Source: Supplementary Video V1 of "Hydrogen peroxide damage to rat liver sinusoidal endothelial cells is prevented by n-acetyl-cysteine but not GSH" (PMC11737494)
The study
The authors expose isolated primary rat liver sinusoidal endothelial cells (LSEC) to hydrogen peroxide at different doses and times, and examine viability, uptake of waste molecules, the cytoskeleton and fenestrations (pores through the flat parts of the cell, grouped in sieve plates).

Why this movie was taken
To follow living cells over time by atomic force microscopy, at 37 °C, without fluorescent labels. Cells are scanned untreated for 30 min, then given 50 µM hydrogen peroxide, later raised to 100 µM in total. A clock is printed (0 to 129 min). The first and last frames show a wide view of several cells, scale bar 10 µm: left, a map with a colour scale in µm, apparently height (brighter is higher; the scale maximum changes from 3 to 4 µm); right, a second map of the same field, unlabelled, quantity not stated. The caption gives 8.5 × 8.5 µm, 100 × 100 pixels, 4 min per frame, so closer views probably come in between.

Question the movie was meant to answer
Do the fenestrations and the cells change after hydrogen peroxide is added, and if so how and when?

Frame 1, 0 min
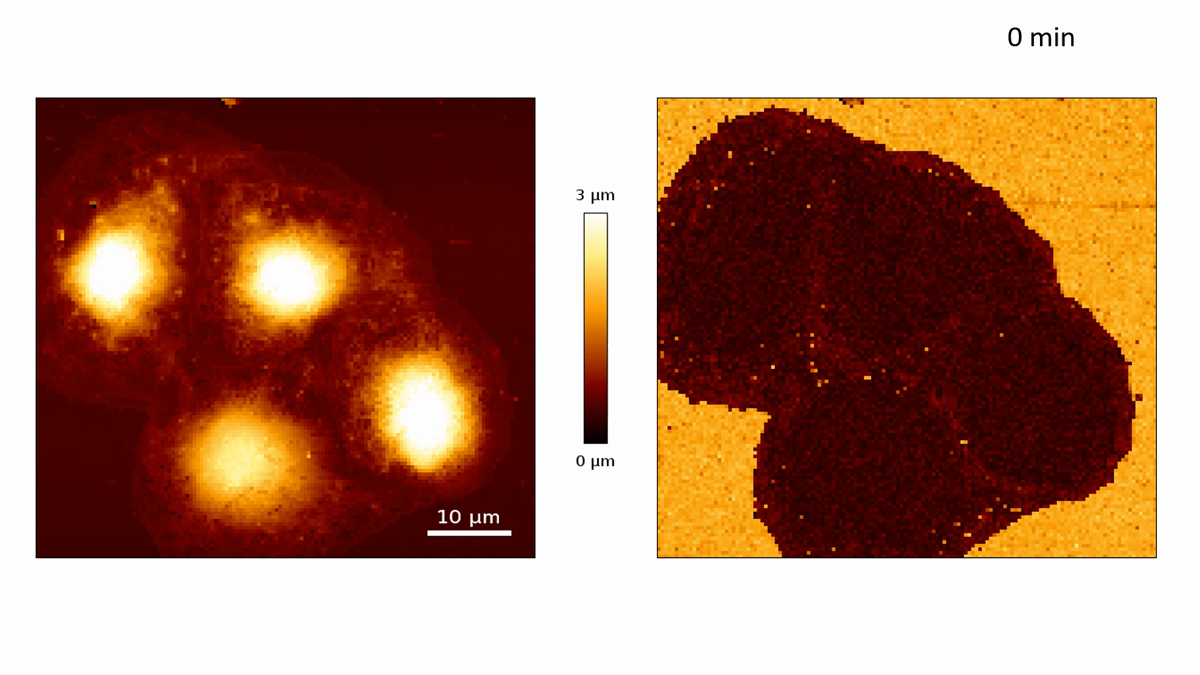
Four liver sinusoidal endothelial cells lie spread and in contact, still untreated, each with a tall centre that probably houses the nucleus and most organelles, surrounded by a very thin sheet of cytoplasm. Three centres exceed the 3 µm top of the height scale and the fourth is somewhat lower, while the outer sheets barely rise above the substrate.

In the liver these cells line the sinusoids, clear waste molecules by endocytosis and filter plasma through fenestrations, open pores without a diaphragm, roughly 50–200 nm wide. From other work, actin and spectrin scaffolds hold the pores open, and pores can form or close within minutes. Hydrogen peroxide could oxidise cytoskeletal and membrane proteins or drain ATP and antioxidant reserves, so the experiment asks whether pores, sheet or whole cell fail first, and at what dose.

At this wide scale individual fenestrations cannot be resolved, so their baseline must come from closer scans. The cells look well attached, with smooth, continuous margins and no retraction. The second map separates cells sharply from bare substrate; if it reports stiffness, which is my guess, the cells are uniformly soft, and the faint lines with scattered high points between neighbours mark thin borders where the probe feels the hard support.

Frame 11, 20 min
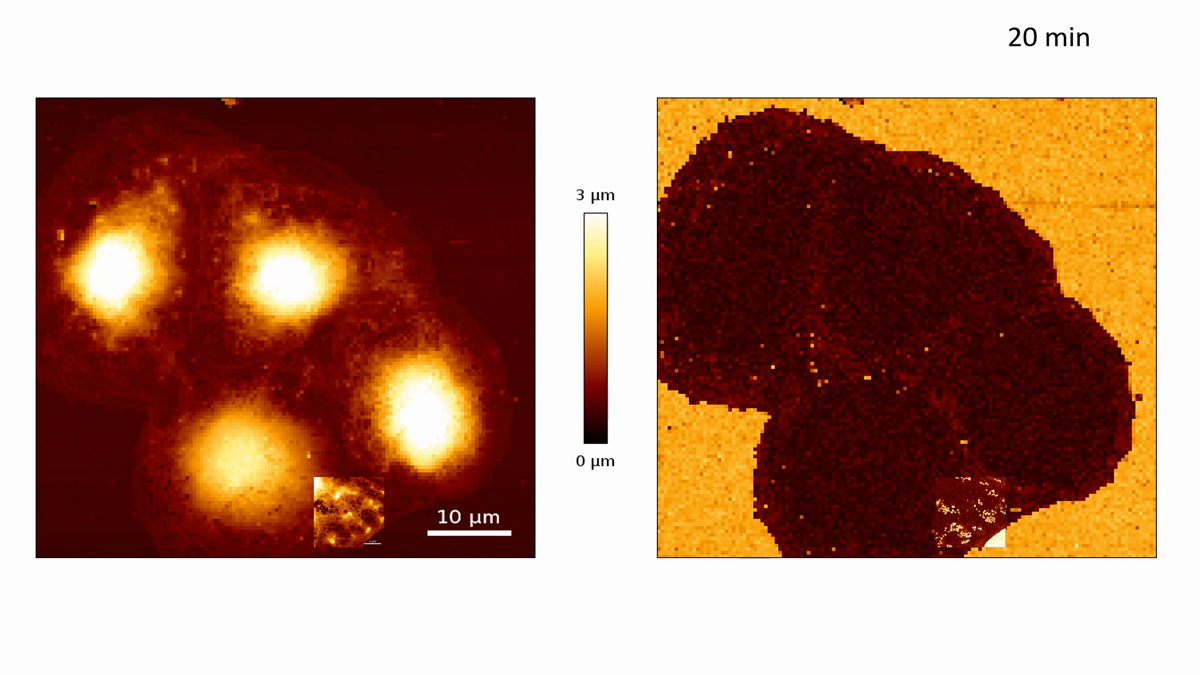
The untreated endothelial sheet is perforated: a close scan of the thin periphery beside the lowest cell body, reaching its free edge, reveals many small dark pits grouped into patches, which are fenestrations in sieve plates. Thicker, raised cytoplasm runs between the patches, probably carrying cytoskeleton, vesicles and organelles that the perforated zones are too thin to hold.

In the second map, clusters of high points lie within this sheet and approach the value of the bare substrate at its corner. If that map reports stiffness, the probe is reaching the hard support through open pores, though very thin cytoplasm could give a similar reading. This revises my earlier reading: some scattered high points, especially near this edge, may be pores rather than cell borders.

The surrounding wide view is the same scan carried over, so it cannot show whether the cell bodies changed. This is one pre-peroxide view; pore turnover needs successive scans.

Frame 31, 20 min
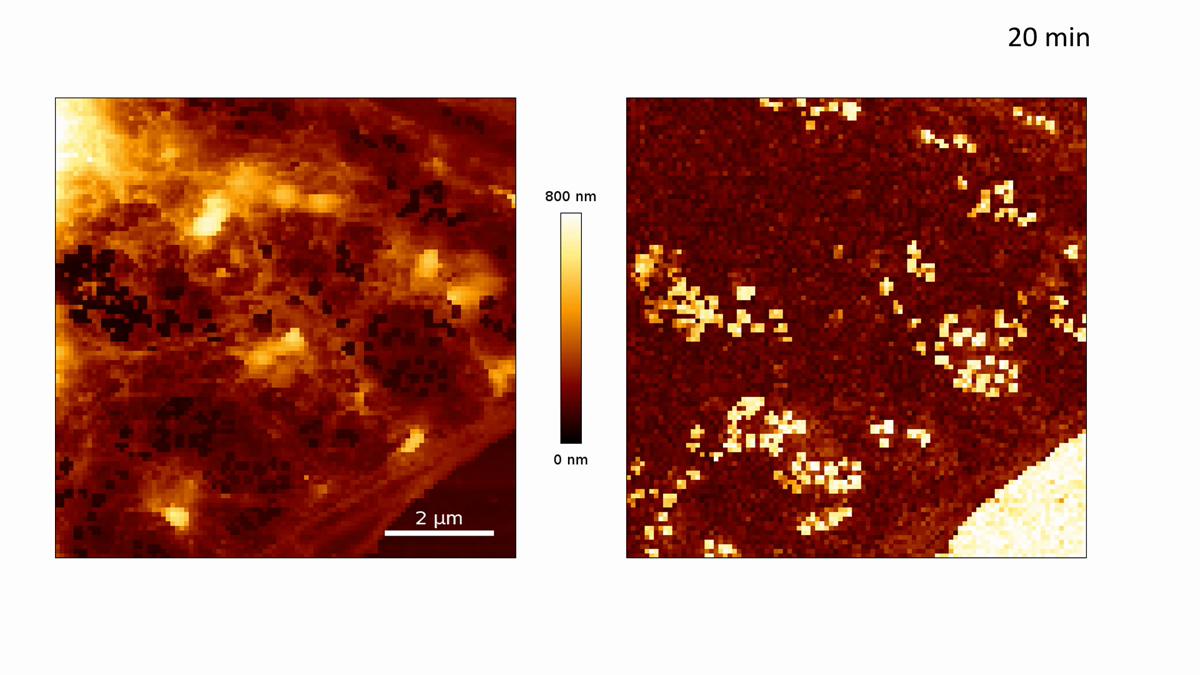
The same untreated cell is now seen at full detail at the same clock time, so this is its baseline state, not a response. The cell keeps its pores in several separate sieve plates, with a few small groups or single pores between them. Cytoplasm several hundred nanometres thick runs between the plates and rises toward the cell body, and its taller lumps are probably vesicles or organelles. Fine strands run parallel to the free margin, perhaps actin bundles supporting the edge.

Most pits coincide with high points in the second map that approach the value of bare substrate, and they sink to about substrate height. This strengthens the case for open fenestrations, though a few pits lack a clear match and may be shallow or closed. At about 85 nm per pixel, pore diameters are only coarse. In the plate nearest the cell body, some pits already run together before peroxide, as unresolved neighbours or truly larger gaps, so merging alone would not later prove damage.

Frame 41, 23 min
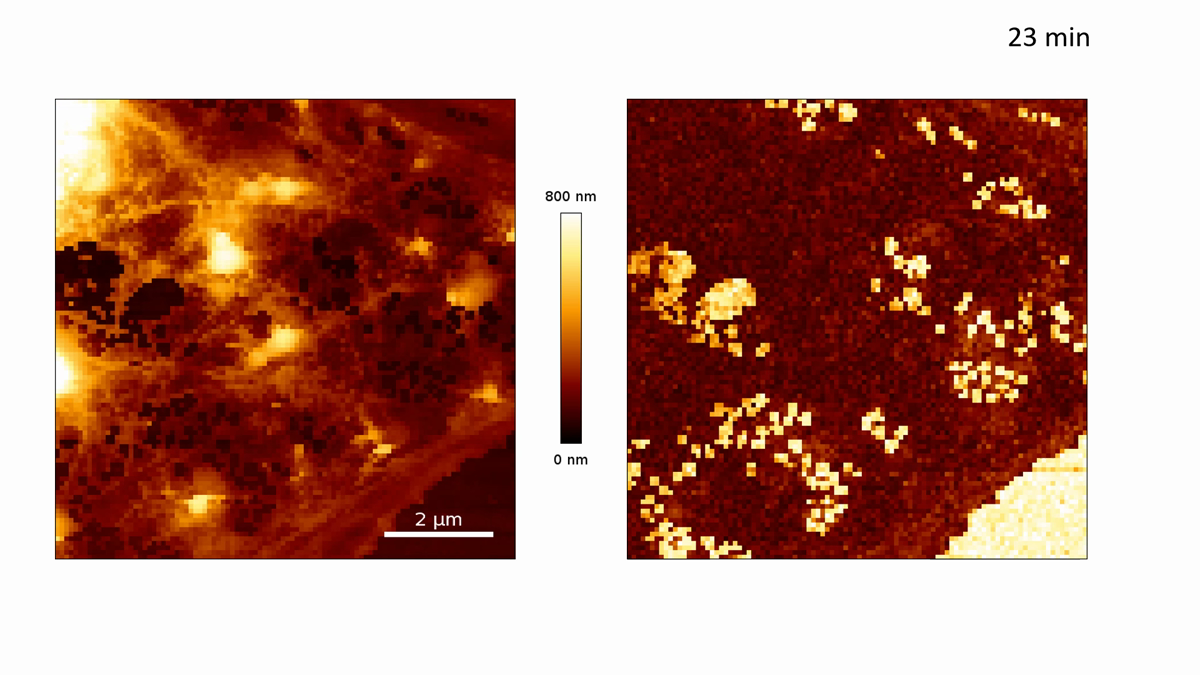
Before any peroxide, the cell is already remodelling its porous sheet within about three minutes. In the plate nearest the cell body, clustered pores have given way to two gaps roughly 1 µm across, far larger than fenestrations, with raised cytoplasm still standing between them. The thin bridges between pores have probably broken or retracted, letting neighbours fuse. Spontaneous weakness, isolation stress or pulling by the probe could each cause this, so gaps alone will not be a peroxide signature. The gaps sink to near substrate height, but much of their area reads below bare substrate in the second map, so residual membrane or incomplete probe contact remains possible.

Elsewhere pores stay small but regroup: a cluster expands between the cell body and the outer plate, while the plates near the free edge change outline. Tall lumps also shift by up to several hundred nanometres, consistent with organelle or cytoplasmic movement. The free margin holds, so this is local remodelling without overall retraction.

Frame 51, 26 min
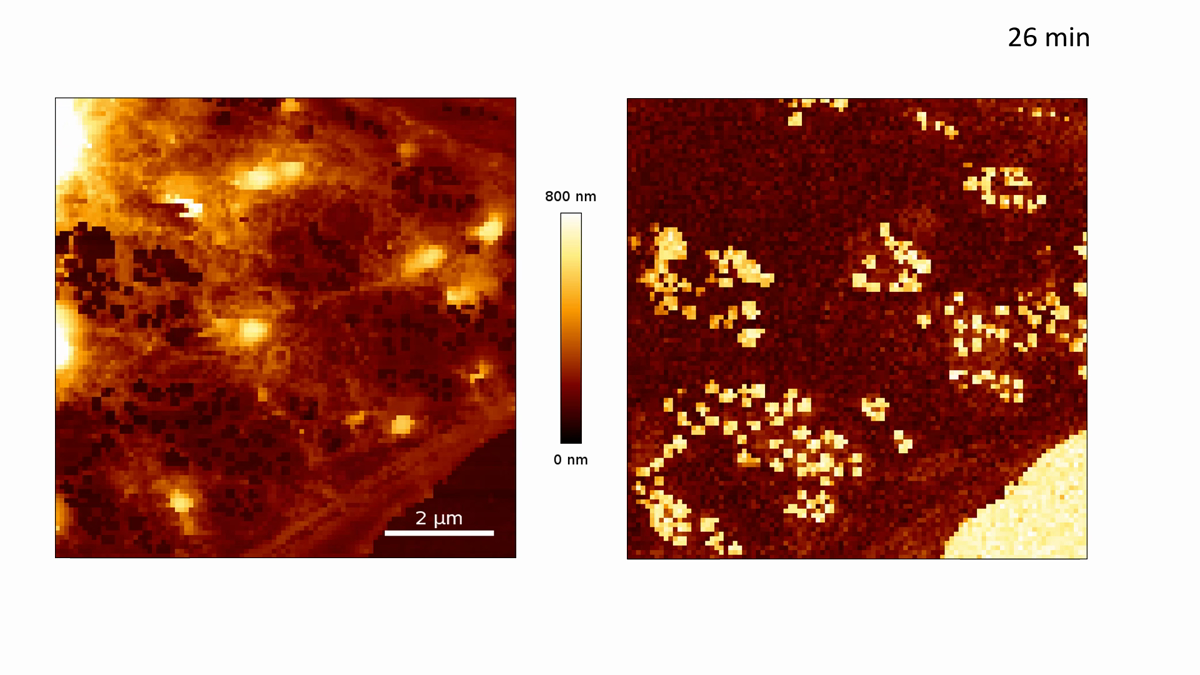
The untreated cell is repairing its large gaps within about three minutes, so they were not lasting tears. Beside the cell body, the first gap has shrunk and broken up into a smaller hole with pores below it, and the second now contains strands and islands of cytoplasm. Membrane and cytoskeleton have probably grown back across the openings, re-dividing them into pore-sized units. This weakens my earlier idea that broken bridges meant fragility: fusion and re-partition may be part of normal turnover, though a brief push by the probe followed by recovery would look similar.

Elsewhere, the large lower plate gains separate, more evenly spaced pores, while a dense cluster in the plate toward the free edge thins to a few, so pores are being redistributed rather than simply lost. One tall lump between the plates is gone from its place, and another, cut off abruptly between scan lines, probably moved during the scan, as a vesicle might. The free margin barely shifts. This lively turnover is the baseline peroxide must be judged against.

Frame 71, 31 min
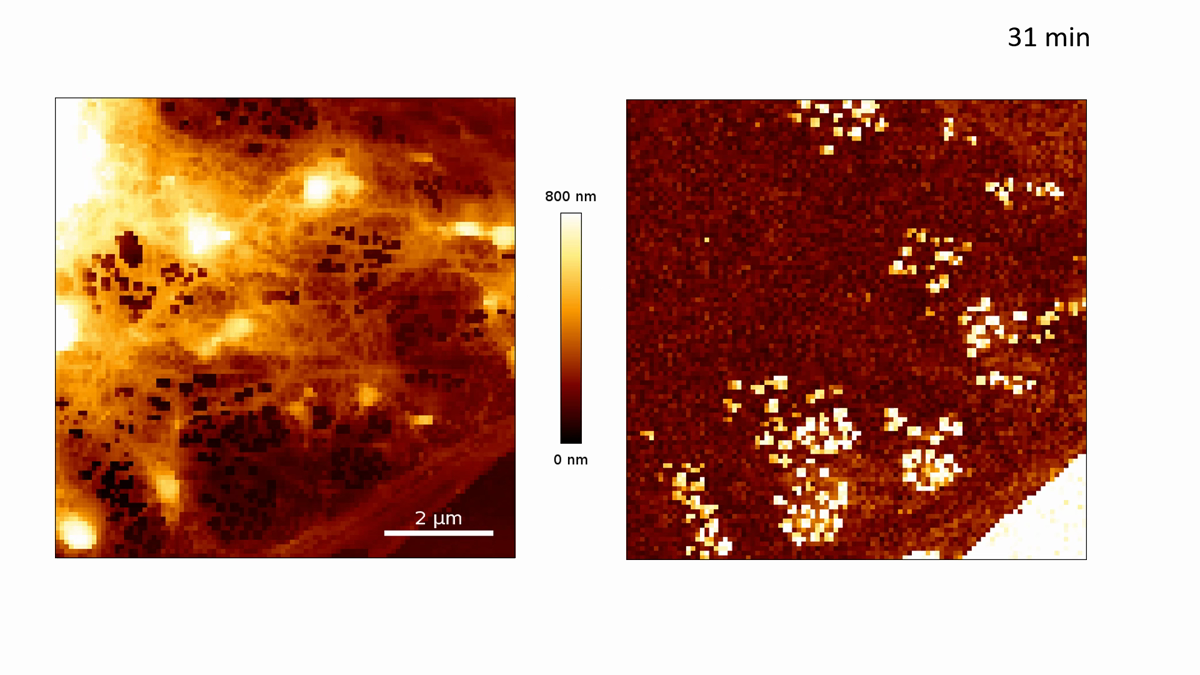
The cell's inner sheet has lifted or thickened, while its pores have regrouped into compact sieve plates near the free edge. Beside the cell body, the larger gap has shrunk to about half a micrometre and the second is now a group of separate pits, so the re-partitioning seen at 26 min continues. These pits, however, are shallower and no longer register in the second map: the probe probably no longer reaches hard support, either because cytoplasm closes their floors or because the taller sheet keeps the tip away. A levelling error could exaggerate the height, but would not by itself explain that loss.

The broad lower plate has divided into denser, rounded clusters. The free margin sits slightly farther outward, but several plates moved the same way, so field drift is likelier than spreading.

The movie announces 50 µM peroxide at 30 min, so this is the first scan after the addition. Parts of the sheet have shifted relative to one another by about 0.4–0.5 µm in five minutes, at least as much as between untreated scans. The cell has therefore not yet visibly stopped remodelling, though most of that interval preceded the dose. One scan cannot separate a rapid response from ongoing turnover or mechanical disturbance by the addition.

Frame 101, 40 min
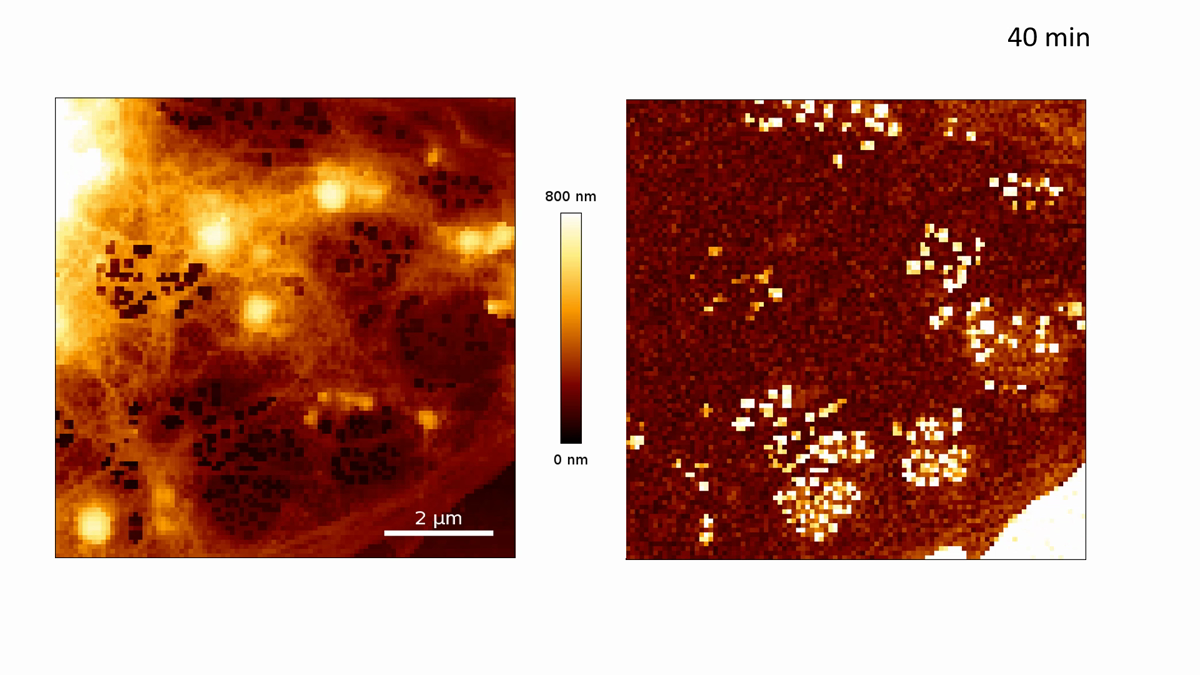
The cell keeps most of its fenestrations in the first ten minutes of 50 µM peroxide, but its remodelling slows sharply. Neighbouring parts of the sheet shifted by roughly 0.3 µm relative to one another between untreated scans; by 34 min they shift by about 0.1 µm, and by 40 min by less still, so plates and lumps largely stay put. Pore patterns also carry over far better from scan to scan. Reduced motility of the actin scaffold would explain this; in other live recordings, 50 µM peroxide cut mean fenestration speed by over 80% (PMC12781066). Without an untreated cell followed equally long, ageing in culture or repeated scanning remain alternatives.

Beside the cell body, the remaining large gap is divided into pore-sized pits by 34 min, so local re-partitioning is not abolished. By 40 min the inner sheet has settled lower and several pits again approach the substrate value in the second map. The thickening at 31 min was therefore partly reversible.

One plate loses most of its pores: the dense column beside the tall lump farthest from the bare substrate shrinks to a few by 34 min and has not recovered by 40 min. Its neighbours persist as rounded clusters framed by raised strands, perhaps cytoskeletal. Early peroxide causes no visible retraction or widespread pore loss here.

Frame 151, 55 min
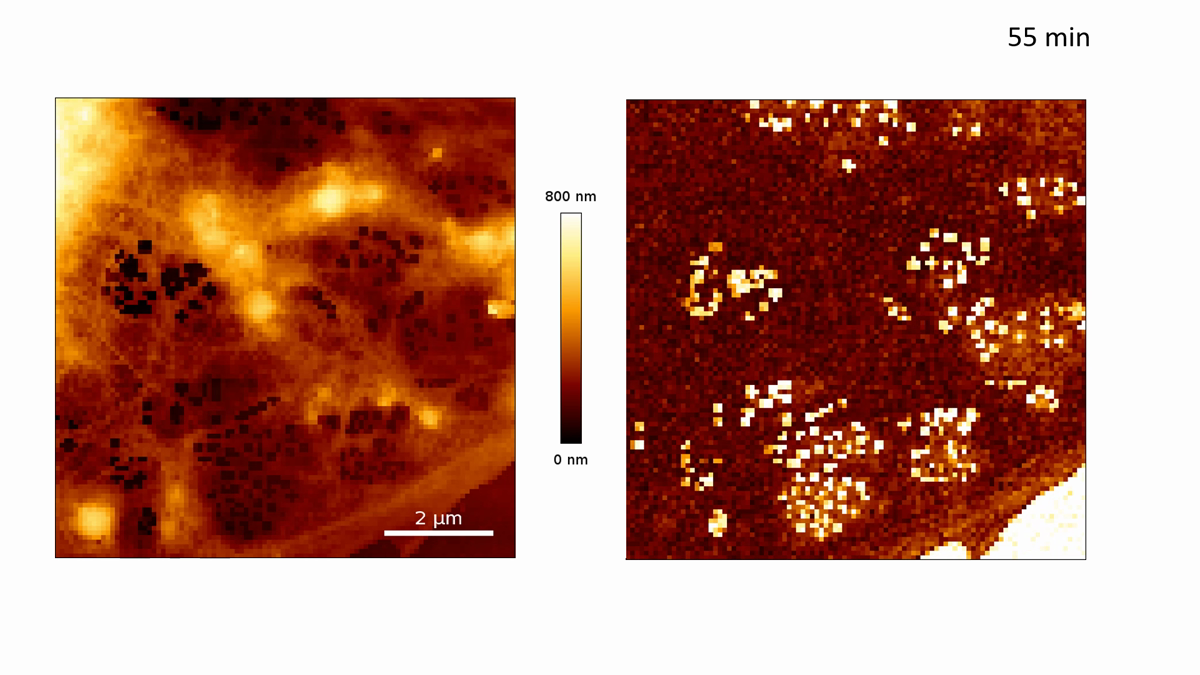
The cell keeps its sieve plates open through about 25 minutes of 50 µM peroxide, but they have become almost stationary. Between scans, neighbouring parts of the sheet now shift by no more than about 0.1 µm, and many pores occupy the same places from one scan to the next, whereas untreated patterns were largely redrawn within three minutes. Peroxide has probably slowed the cytoskeletal movements that shift and rebuild pores, although this cell has no untreated partner.

Slow local changes continue. In the plate beside the cell body, pores draw into two compact clusters and some merge into gaps a few hundred nanometres wide by 55 min. Many more of these pits now approach the substrate value in the second map, from 43 min onward, so they are probably open to the support. This favours the idea that the thicker sheet had kept the probe from reaching bottom. A short arc of pores also opens beyond the neighbouring tall lump, which itself stretches into a ridge, perhaps as organelles or cytoplasm redistribute.

The free margin barely retracts, but a band behind it reads higher in the second map, possibly from thinning or actin reinforcement. Its apparent height gain is unreliable because bare substrate rises too. The height map shown at 49 min duplicates that of 43 min, although its second map is new, so its apparent reversal is not evidence of recovery. The sparse column has not refilled.

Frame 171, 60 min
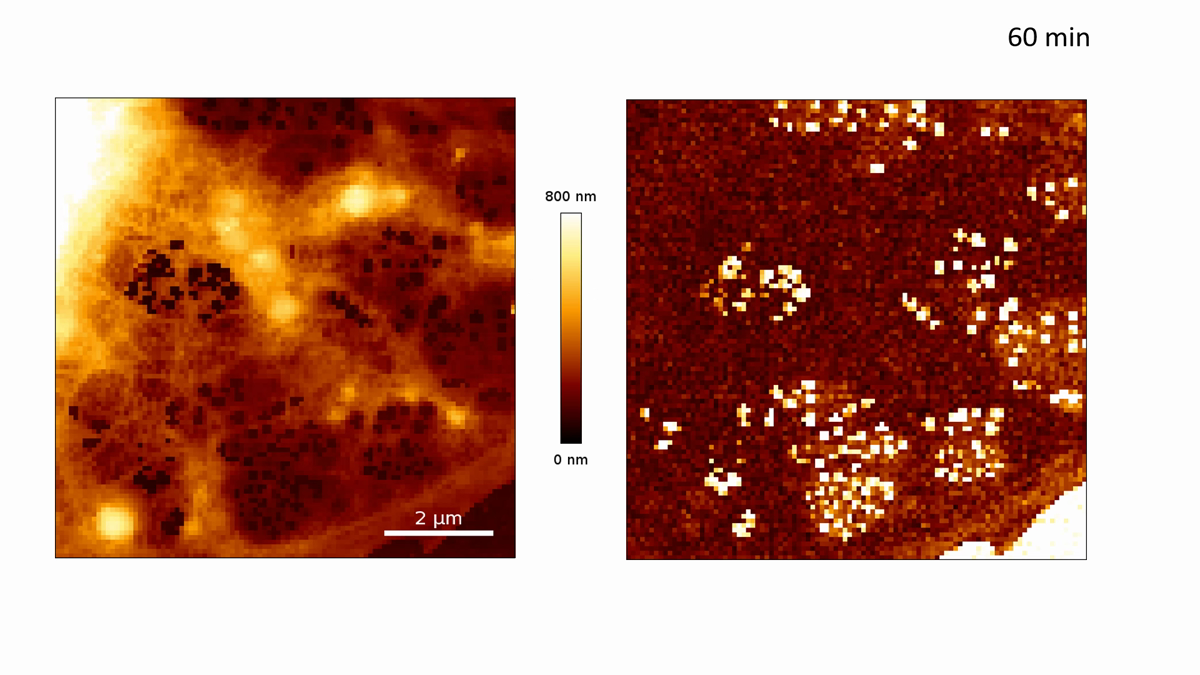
The cell keeps its sieve plates open about 30 minutes after the first dose, and still re-forms some bridges between its nearly stationary pores. The movie announces 100 µM peroxide at 59 min, so this scan comes about a minute after the second addition and mainly shows the state reached in 50 µM. Beside the cell body, the gaps that had merged by 55 min are divided again into smaller pits, some strung around a ring, so cytoplasm has probably been rebuilt between them. The reverse happens in a small group beside the isolated tall lump, where separate pits join into a gap about half a micrometre wide. Both directions occur within five minutes, so local repair appears to persist, but on a much smaller scale than before peroxide, when whole plates were redrawn.

The row of pores beyond the neighbouring ridge now registers more strongly in the second map, so more of it is probably open. Tall lumps, plates and free margin all move together by nearly half a micrometre across the addition, which fits a shift of the field rather than spreading. Bare substrate reads lower again, supporting levelling as the source of the band's earlier height gain; its higher second-map value persists.

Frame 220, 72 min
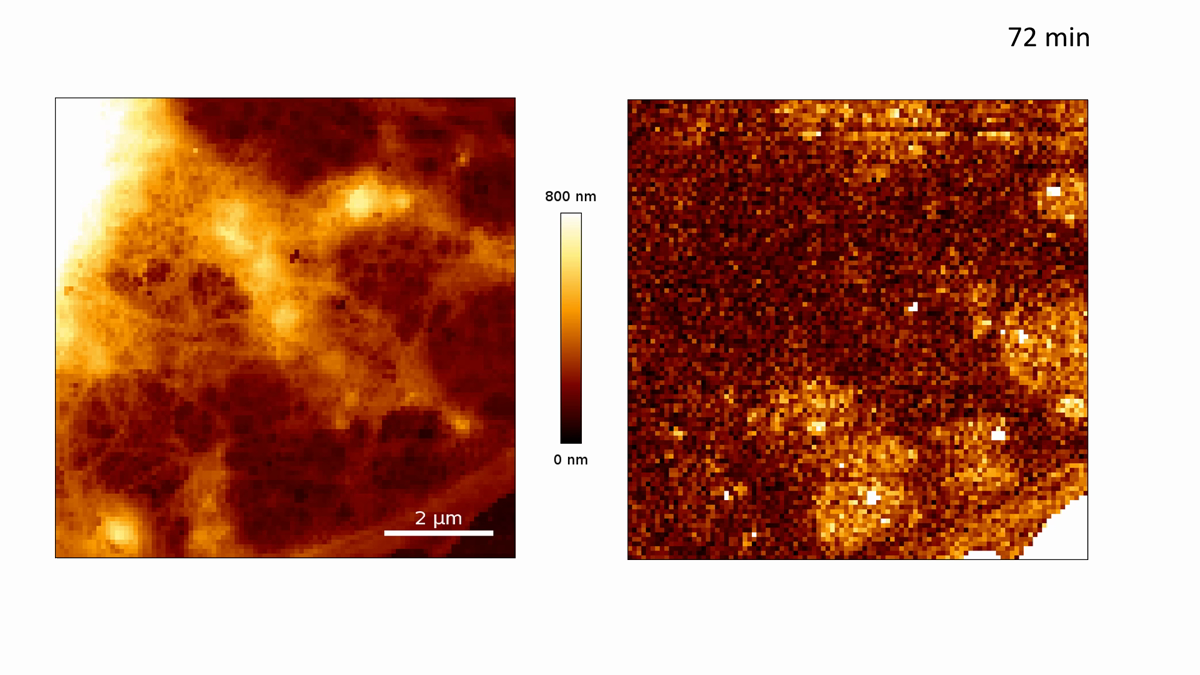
The cell is now closing its fenestrations across every sieve plate in view, its first general loss of pores, and it begins within minutes of the second peroxide dose at 59 min. Clearly open pores fall from about 100 at 60 min to roughly 75 at 63 min, 50 at 66 min, 25 at 69 min and 10 at 72 min. They fail plate by plate, beginning beside the cell body, and the remaining pits are shallow.

The plates themselves stay thin and read moderately above the surrounding cytoplasm in the second map, as expected if thin membrane now covers the hard support. The cell therefore appears to seal its pores rather than tear or dismantle the plates. Fine strands, perhaps actin, stand out between them, and the free margin holds.

The timing points to the raised dose, though a delayed effect of the first 50 µM cannot be excluded in one cell. Oxidation of the pore scaffold or falling ATP could drive the closure; in other work, destabilising the spectrin-actin ring closes fenestrations rapidly (PMC7311612), and diamide, a thiol oxidant, disrupts spectrin and affects fenestrations (PMC11556108). A blunted or fouled tip could also miss pores, and the second map is noisier; the still-resolved strands and sharp substrate edge argue against tip failure as the whole explanation.

